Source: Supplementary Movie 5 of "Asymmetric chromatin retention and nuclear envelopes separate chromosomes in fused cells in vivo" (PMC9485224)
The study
The authors use a 532 nm pulsed laser to make a small lesion at the interface between a neural stem cell (neuroblast) and a neighbouring, smaller ganglion mother cell (GMC) in intact, dissected third-instar Drosophila larval brains. This fuses the two into one hybrid cell. They then follow how chromosomes and microtubules from the two cells behave.

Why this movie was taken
It belongs to the part on microtubule organisation in hybrid cells during division. From the text it should be a wild-type neuroblast–GMC hybrid; the full caption was not available, so the exact fusion time and any marker not visible here are unsure. There is one greyscale panel, most likely the microtubule marker cherry::Jupiter, filmed by spinning disc confocal. Surrounding brain cells are also labelled. The printed clock (h:mm:ss) runs from about 0:00:45 to 1:12:00; what its zero refers to is not stated. Scale bar 5 µm.

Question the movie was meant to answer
How are microtubules organised in a hybrid cell over time, and how does their arrangement change during division?

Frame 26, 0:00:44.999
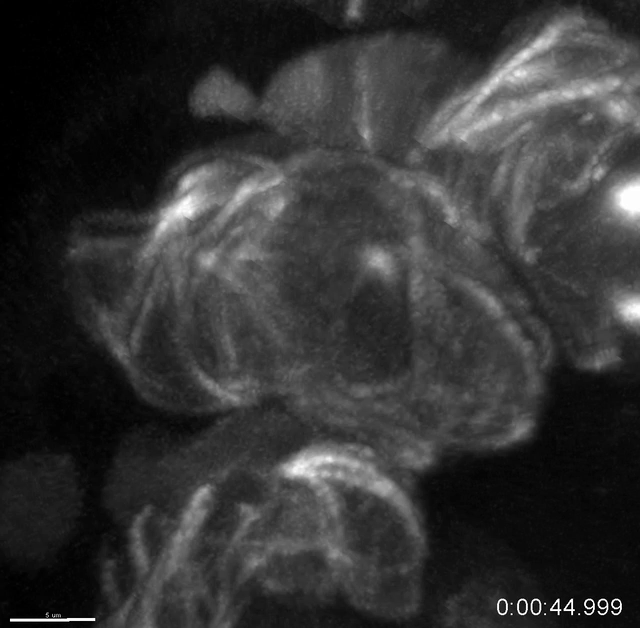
The cells here are a larval brain neuroblast and its neighbours, most likely reported by cherry::Jupiter, which binds along microtubules. A neuroblast normally divides asymmetrically, renewing itself and budding off a smaller GMC, which then usually divides once more into neurons or glia. In fly neuroblasts generally, the centrosome with the daughter centriole stays active through interphase and anchors an aster at the apical cortex, presetting the next spindle axis, while its sibling stays inactive until mitosis (PMC7433902). Fusing neuroblast and GMC puts both sets of centrosomes, microtubules and chromosomes into one cytoplasm. The experiment asks whether they then build a shared array or stay separate; the movie's opening card calls this a wild-type hybrid with 'II'-type spindle architecture and says arrows will mark a neuroblast spindle and a GMC spindle.

The large central cell, presumably the hybrid, appears to be in interphase. It has no spindle, and one modest focus, probably an active centrosome, sits beside a dark area that is likely a nucleus excluding the marker. Microtubules run in curved bundles around the flanks, densest in the smaller compartments on one side, while the central cytoplasm is sparse. How far fusion has gone, and which flanking compartment came from the GMC, cannot be settled from this frame. A neighbouring cell carries two far brighter foci about 7 µm apart, consistent with mature centrosomes entering mitosis.

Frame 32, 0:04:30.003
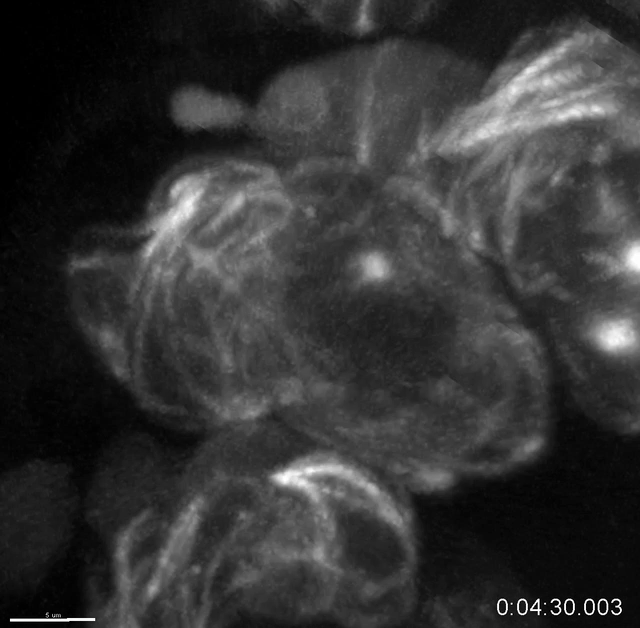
The central cell is loosening its interphase microtubules on the flank nearest the bright-centrosome neighbour. At first, bundles arched around the probable nucleus and set the cell centre apart from that flank. From about 3:00 they gave way to diffuse Jupiter signal, while the marker-poor central area spread toward the flank. The simplest reading is that the interphase basket is being dismantled or has shifted in focus; unfused neuroblasts also clear their interphase bundles before mitosis. Two compartments merging into one cytoplasm would look similar, but no clear membrane outline shows it, and the outer flank keeps its own curved microtubules.

The presumed centrosome persists and has become a sharper, more compact focus, which suggests it remains an active organiser, though it has no spindle or clear second partner. Bundles in the compartments on the opposite side persist, so depolymerisation is not general.

In the neighbour, the two foci move from about 7 to 5 µm apart in projection without a spindle visible between them, perhaps because their axis is tilting; one focus is partly cut off by the field, so true convergence cannot be shown.

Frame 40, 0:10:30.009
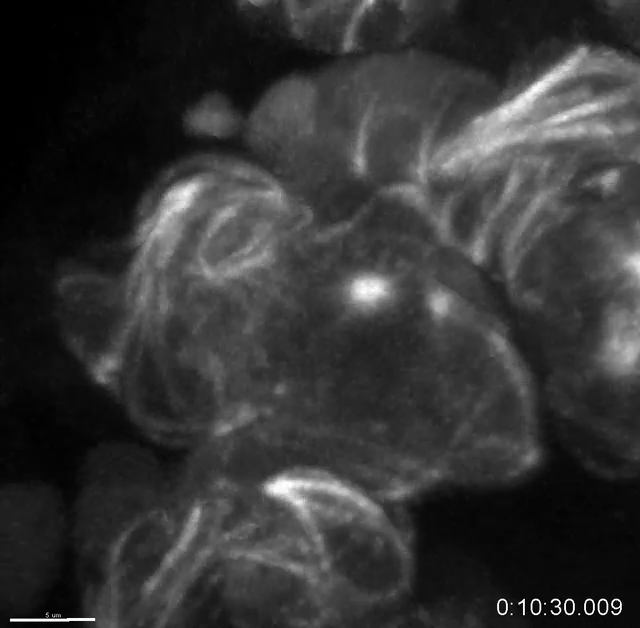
The central cell is probably preparing for mitosis, with its microtubule nucleation concentrating at centrosomes. The first focus grows brighter and broader, and by 9:45 a second appears nearly 5 µm away, against the flank facing the mitotic neighbour, then brightens by 10:30. In fly neuroblasts the centrosome carrying the daughter centriole stays active, while the mother-centriole centrosome stays inactive until it matures in prophase (PMC7433902), so this may be the neuroblast's own second centrosome maturing. A GMC centrosome activated in shared cytoplasm is also possible, and drift into focus could contribute. Microtubules now line the cortex running away from it, but no spindle joins the two foci. The marker-poor region, probably the nucleus, loses contrast without clear evidence of envelope breakdown.

In the neighbour, dense Jupiter signal fills in between or beside the foci from about 6:45, consistent with spindle assembly after nuclear envelope breakdown, though the cell is cut off by the field. The bundles on the central cell's opposite side persist, suggesting that they belong to cells still in interphase.

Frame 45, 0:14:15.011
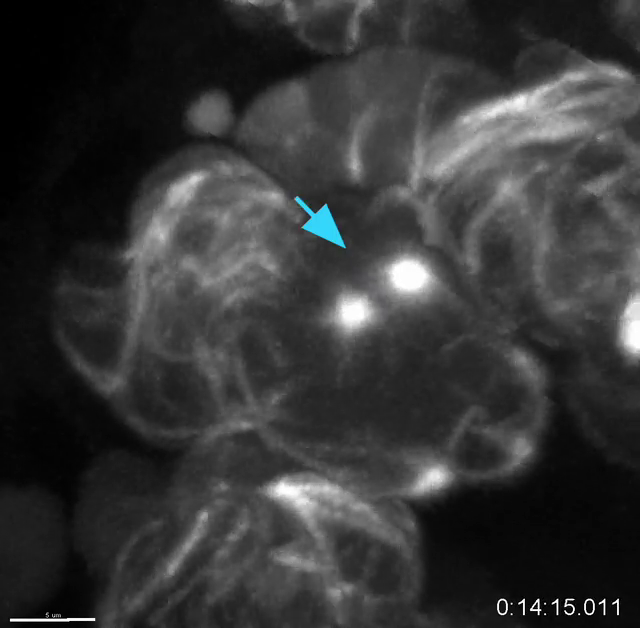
The hybrid's two large centrosomes are now both strong microtubule organisers, as expected late in mitotic preparation, when centrosomes recruit pericentriolar material and γ-tubulin. The second focus catches up with the first by about 12:00 and then carries the larger halo. They approach to about 3 µm, then move to nearly 4 µm apart as their axis swings by some 45°, so they are repositioning but have not clearly separated to opposite poles. An arrow appears at 14:15; by the opening card it marks the neuroblast's array, so these are the neuroblast's own two centrosomes. The broad dark region beside them holds no spindle, which fits an intact nucleus.

Meanwhile, microtubules along the flank facing the mitotic neighbour fade, consistent with interphase arrays being dismantled. At the far end, microtubules now outline a small rounded compartment, and a spot at its base brightens steadily from about 12:00. That could be a bundle junction, but steady brightening also fits a centrosome maturing. The compartment may be an unfused neighbour, or the GMC or a GMC-derived domain keeping its own array.

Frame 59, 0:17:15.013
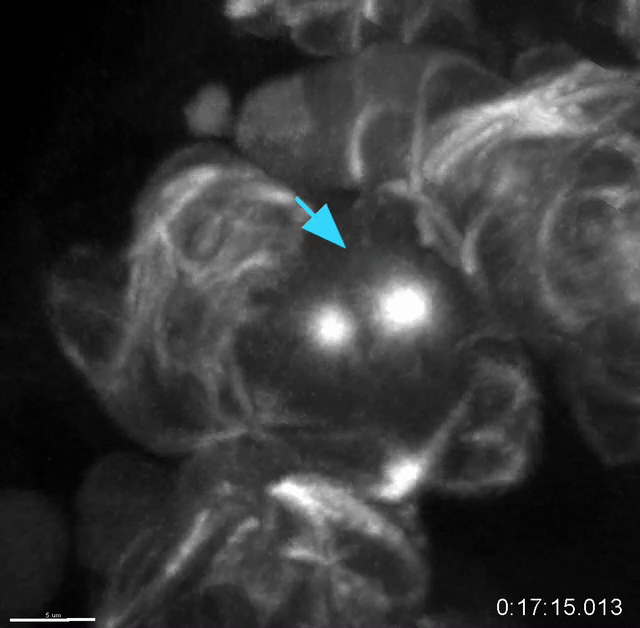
The hybrid is still in mitotic preparation: the neuroblast's two centrosomes strengthen as organisers and move into the cell, but no spindle forms. Both asters carry broader Jupiter halos, the larger especially, consistent with increasing nucleation around recruited pericentriolar material. The pair shifts about 1.5–2 µm inward. Its axis swings a little further until 15:45, then turns back by about 25°, probably pulled or pushed by astral microtubules and motors such as dynein, although a focal shift could add to this. Their spacing fluctuates between about 3.9 and 4.5 µm, so I would not call this sustained separation. Without a chromosome or envelope marker, nuclear envelope breakdown remains unresolved.

The small compartment becomes more sharply set apart by 15:45, when a straight microtubule bundle lines its border with the central cell. The spot at its base becomes nearly as bright as the large asters and lengthens to about 2 µm. A border array this distinct suggests that the compartment still organises its own microtubules. The spot could be converging bundles, but its intensity and elongation also fit a pair of closely spaced GMC centrosomes becoming active.

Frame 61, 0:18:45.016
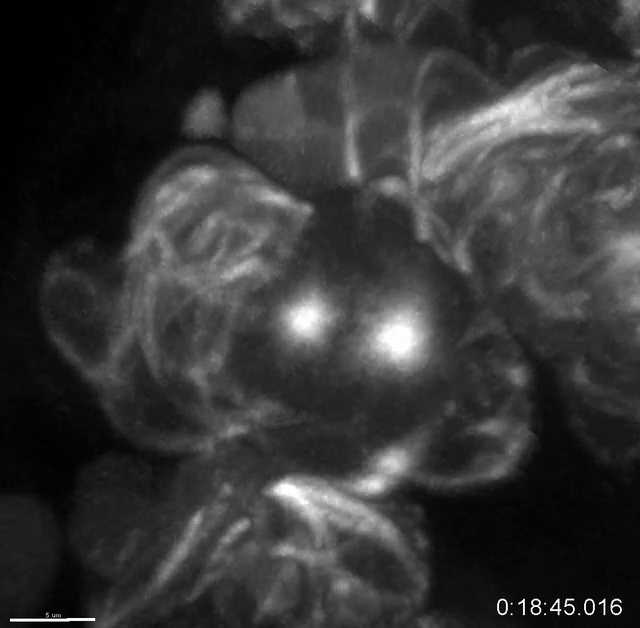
The neuroblast's two centrosomes in the hybrid now separate clearly, an early step toward a bipolar spindle, though no spindle has formed between them. Their spacing grows from about 4.5 to 5.4 µm by 18:00 and 5.7 µm by 18:45, while their axis turns by roughly 25–30°. In other cells this separation is driven by kinesin-5 sliding antiparallel microtubules and by dynein pulling on asters; either could act here. Both asters keep broad halos, but their cores saturate the display, so a further rise or fall in nucleation cannot be read.

The small compartment's border array, intact at 18:00, partly disappears by 18:45: the straight bundle loses its inner stretch, and the bright signal at its base resolves into two foci about 1.6 µm apart. Two compact spots where there was one elongated one suggest a centrosome pair, probably the GMC's, separating from the bundles that converged on it. If so, mitotic activity in shared cytoplasm may be dismantling the compartment's interphase microtubules. However, neighbouring arrays also change appearance at this time point, so a focal shift could contribute to the loss.

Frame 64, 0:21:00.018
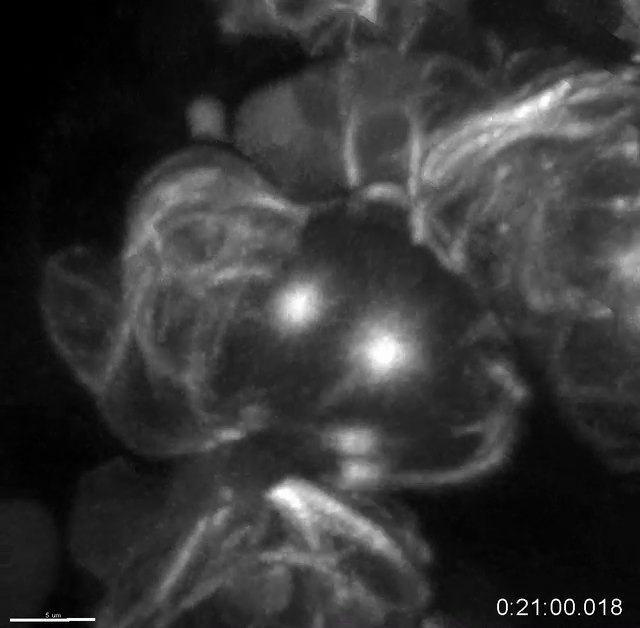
The small compartment's microtubules are being remodelled, and it now looks more likely to share cytoplasm with the central cell. Its border bundle stays missing through 21:00, so a brief focus change is less likely, although without a clear membrane outline fusion is not shown directly. Only the curved outer bundle persists, ending near the pair of foci.

That pair moves about 2 µm away from the compartment into the central cell's territory and reorients sharply, keeping a spacing of about 1.5–2 µm. Two compact foci that travel together while the bundles around them vanish behave like a duplicated centrosome pair, probably the GMC's, becoming active in mitotic cytoplasm. Broken bundle ends or a midbody remnant are less likely, but not excluded without a centrosome marker.

The two large asters turn another 15–20°, with little net separation after a brief widening to nearly 7 µm at 20:15. From then the larger one extends a faint microtubule streak toward the pair, probably probing or pulling on that region. No spindle links the asters yet.

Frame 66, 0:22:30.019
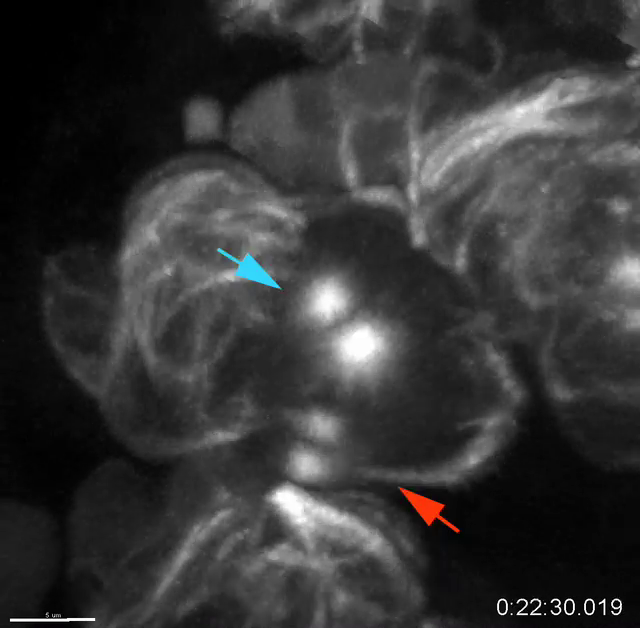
The central cell now looks like a hybrid carrying two sets of centrosomes, four organisers in all. The small pair rounds up into two compact foci about 2.4 µm apart, slides roughly 2–3 µm along the cell edge and comes away from the curved outer bundle, whose inner end is now free. Moving independently as two rounded, aster-like foci fits GMC centrosomes switching on in a shared mitotic cytoplasm. Two arrows appear now, and the opening card assigns them: one marks the neuroblast's array at the large pair, the other the GMC's array beside the small pair.

The large asters do not keep separating. Their spacing falls from nearly 6 to about 3.2 µm, mostly after 21:45, while their axis turns another 25°. Dynein-driven attraction could draw them together, but an axis tilting in depth would also shorten the projected distance. The faint streak toward the small pair is gone, so any link was transient. No spindle has formed.

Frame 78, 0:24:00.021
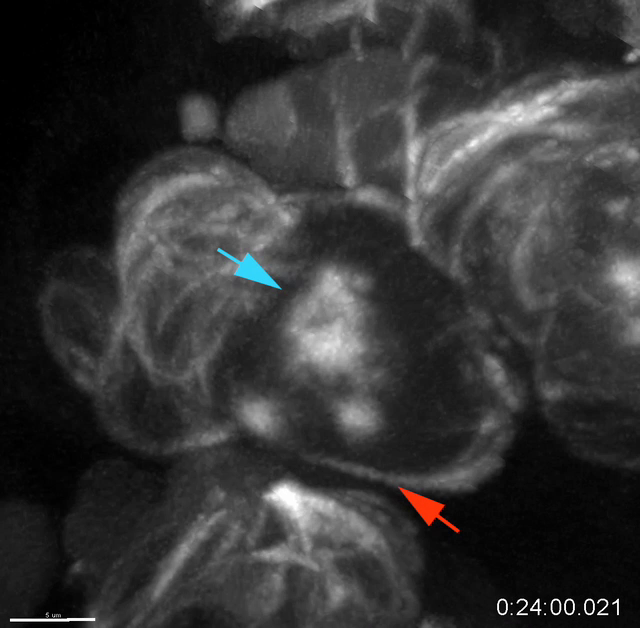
The hybrid has probably passed the neuroblast's nuclear envelope breakdown and begun assembling a spindle from its large centrosome pair. At 23:15 both asters are still distinct, under 4 µm apart, and microtubules fill in between and beside them; by 24:00 they have merged into one dense, irregular mass about 5–6 µm across with a dimmer middle. This fits microtubules entering the former nuclear space and crowding around chromosomes, which would exclude Jupiter. Clear poles are not visible at 24:00, so the spindle may be immature or seen obliquely.

The GMC pair does not join this mass. Its foci separate quickly, from about 2.4 µm to 4.4 µm at 23:15 and 5.6 µm at 24:00, one near the cell edge and one deeper inside, with no spindle between them. Each can be followed through this step, so this is centrosome separation in a second, lagging array. The outer microtubule bundle now extends farther along the cell edge toward the outer focus, so the free inner end I described was not a lasting detachment, or was only out of focus.

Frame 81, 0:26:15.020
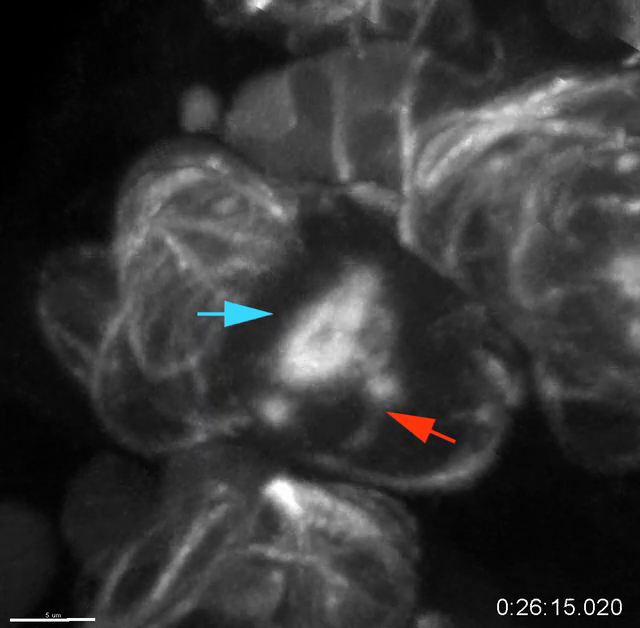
The hybrid's large microtubule mass is becoming a recognisable spindle, probably from the neuroblast's centrosomes. By 25:30 it has drawn out along an oblique axis, and by 26:15 it is about 7 µm long, tapering at one end but still broad at the other. Motor-driven sorting and bundling of microtubules around chromosomes probably does this, though chromosomes are not visible.

The two presumed GMC foci persist about 6 µm apart, but the inner one moves toward the spindle's broad end. From 25:30 faint microtubules join it to the spindle flank, so my statement that this pair stays outside the mass no longer holds for both foci. It may be capturing the same chromosomes or crosslinking with spindle fibres, although overlap in depth could mimic contact. The outer focus has no clear link.

Between the foci, a rounded marker-poor area edged partly by a faint microtubule arc could be the GMC nucleus, still intact and lagging the neuroblast's.

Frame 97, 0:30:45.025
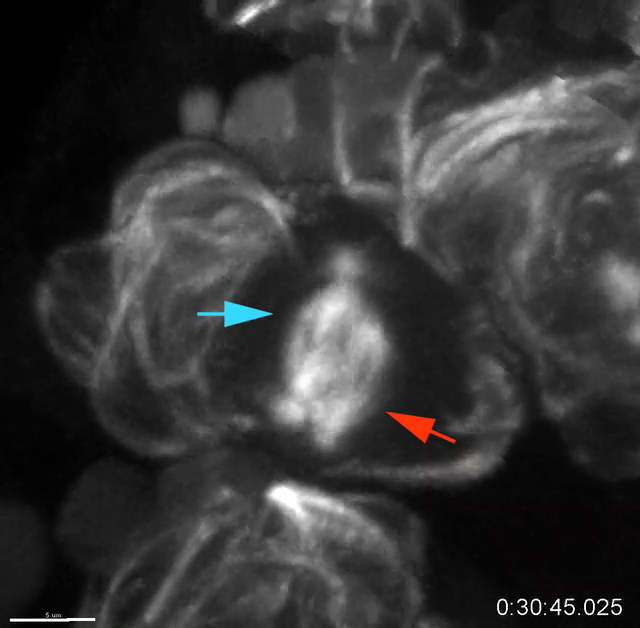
The hybrid builds a second spindle from the GMC foci, which then swings round to lie parallel with the neuroblast's spindle. By 27:45 microtubules fill much of the marker-poor area between the two foci, consistent with the GMC's nuclear envelope having opened after the neuroblast's. This links the outer focus too, and suggests the inner one was a pole of its own array, not simply attaching to the neuroblast's chromosomes as I proposed.

By 28:30 this array is a dense spindle about 5 µm long, with only a narrow cleft between it and the larger one, their axes about 25–30° apart. Over the next two minutes its inner pole climbs the flank of the neuroblast's spindle; by 30:45 the axes are within about 5° and the cleft is gone, leaving a barrel about 11 µm long. Three outer corners still show two spindles side by side: two tips nearly 3 µm apart at one end, and a bright lateral pole more than 4 µm short of the neuroblast's compact far pole. Crosslinking motors such as kinesin-5 and kinesin-14 (Ncd) could zip neighbouring fibres into alignment. In bovine zygotes, dual spindles likewise align and then appear fused at metaphase (PMC8563290), so a vanished cleft does not prove that the fibres or chromosomes mixed. No anaphase is evident.

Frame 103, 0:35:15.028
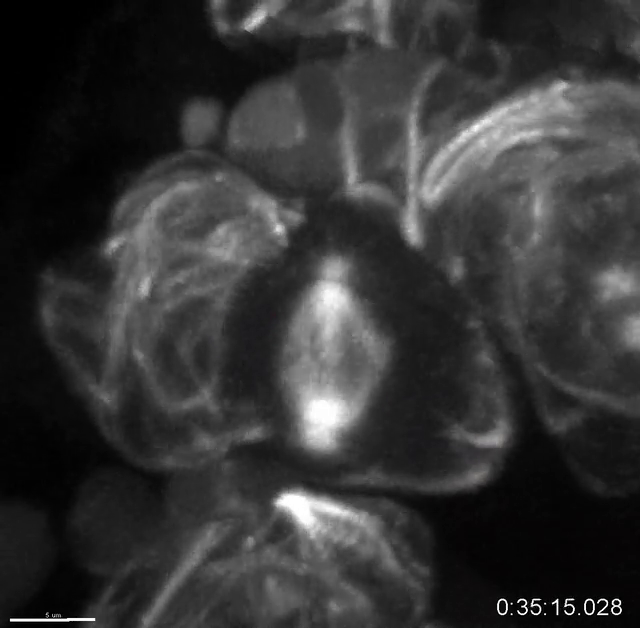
The hybrid packs its two aligned spindles tightly together, bringing one pair of poles into near contact. The two tips at the split end draw together by about 31:30–32:15, and by 35:15 they form a single blunt, bright pole. Dynein and Ncd, which focus minus ends in other fly spindles, probably gather these poles; the extra Jupiter signal could reflect two centrosomes' worth of microtubules, but they cannot be counted here.

The other ends do not meet in the same way. The GMC spindle's lateral pole is still a distinct bright corner on the flank at 31:30, several micrometres short of the neuroblast's far pole, and a shoulder remains there through 34:30 while its signal fades. A narrow dark gap inside this flank around 33:45–34:30 may be the seam between the spindles, or chromosomes displacing fibres. By 35:15 the whole array is more nearly symmetrical, with its middle dimmed and signal concentrated toward both ends. So the pair looks like one bipolar spindle but may still be two in parallel. The last change, within 45 s, fits late metaphase or kinetochore fibres starting to shorten in anaphase; no elongation or furrow is visible, so anaphase onset remains a guess.

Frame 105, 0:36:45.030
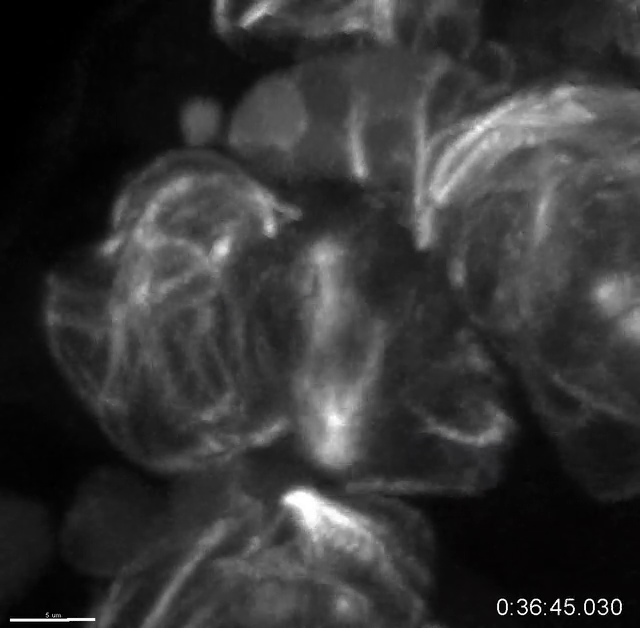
The hybrid has probably entered anaphase, its closely aligned spindles elongating together, which strengthens my earlier guess about timing. The array lengthens from about 11.5 to just over 13 µm, most of it by 36:00, then narrows and loses much of its Jupiter signal. Once cyclin B is destroyed, kinesin-5 and related motors can slide overlapping fibres apart as kinetochore fibres shorten; both could contribute here. This comes roughly 13 minutes after microtubules first filled the neuroblast's nuclear space, against about 6–7 minutes in the study's unfused neuroblast control. The late-arriving GMC chromosomes may therefore hold back anaphase through the spindle checkpoint, though this compares single cells.

At 36:00 the flank fibres spread outward and weaken, and a corner juts out on the flank that carried the GMC spindle's lateral pole. By 36:45 a bundle from one pole ends beside a dim middle without a clear matching fibre beyond it, as if half-spindles were coming apart around unlabelled chromosomes. The same pole resolves into two spots about 1.5 µm apart along the axis, perhaps two centrosomes or one centrosome with a separate fibre focus.

Faint fibres beside the spindle could be growing asters, but neighbouring arrays also change, so a focal shift may contribute to these and to the dimming. No furrow is visible.

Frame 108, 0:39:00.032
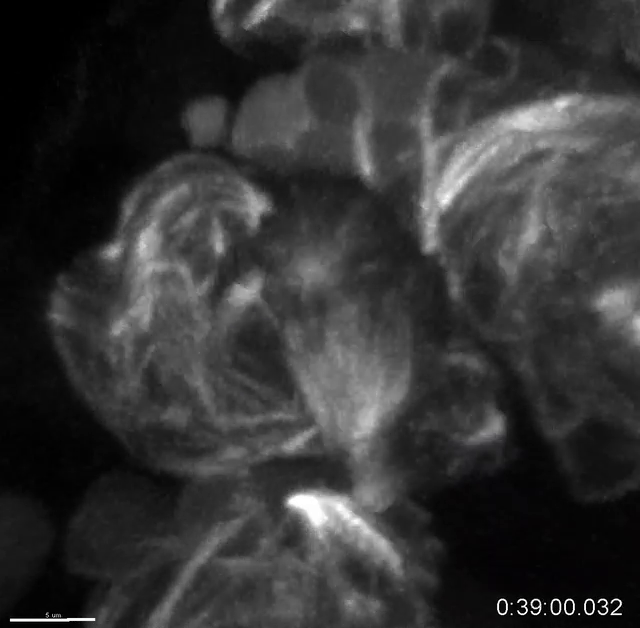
The hybrid has gone from anaphase into what is probably telophase, reorganising its spindle microtubules into a broad central spindle. The array first hollows out at 37:30, its half nearer the lower cluster of cells tapering to a tip separate from the pole. By 38:15–39:00 microtubules fan across most of the cell and converge toward that pole through a stalk only 1–2 µm wide. The stalk sits at the base of the half-spindle, where fibres gather on the pole, so it is probably not a furrow. In fly neuroblasts, centralspindlin and Pav/MKLP1 bundle the central spindle while a RhoA-driven myosin ring compacts it; the fan may be the first stage of this, and neighbouring bundles reaching toward its narrowing side are compatible with early ingression, but no membrane outline shows it. The fan lies toward one end of the cell, as expected before an asymmetric division.

The inner of the two spots I noted at that pole now looks like fibre convergence, not a second centrosome. The opposite pole becomes a diffuse aster with radiating fibres, by 39:00 separated from the fan by a dimmer zone where chromosomes may lie.

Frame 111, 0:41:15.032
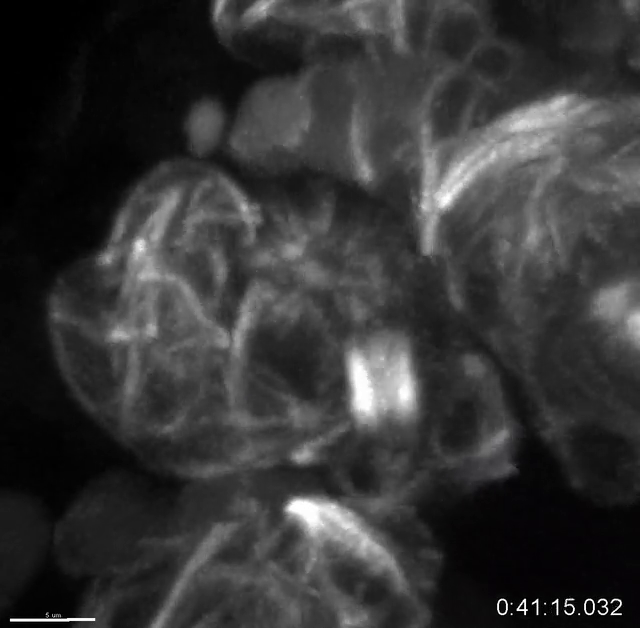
The hybrid is compacting its central spindle at one site, consistent with a single cytokinesis. The broad fan of microtubules shrinks to a barrel about 5 µm wide by 39:45 and 4.3 µm by 40:30, then narrows only slightly, to 4 µm, by 41:15, while shortening from roughly 7.5 to 5.7 µm. Jupiter signal rises sharply along first one flank and then the other, leaving two bright bands about 3 µm apart. They could be the edges of one hollow barrel where fibres are crowded and crosslinked by the contractile ring and Pav/centralspindlin, or central spindles from the neuroblast and GMC compacting side by side; this marker cannot tell these apart. Neighbouring compartments spread into the space beside the barrel, supporting furrow ingression without directly showing the membrane.

The lower pole's signal fades, and by 41:15 a dark, faintly rimmed area about 2 µm across lies beyond the barrel, possibly chromatin or a reforming nucleus in the smaller daughter. The opposite aster breaks into scattered patches and short fibres, consistent with mitotic exit.

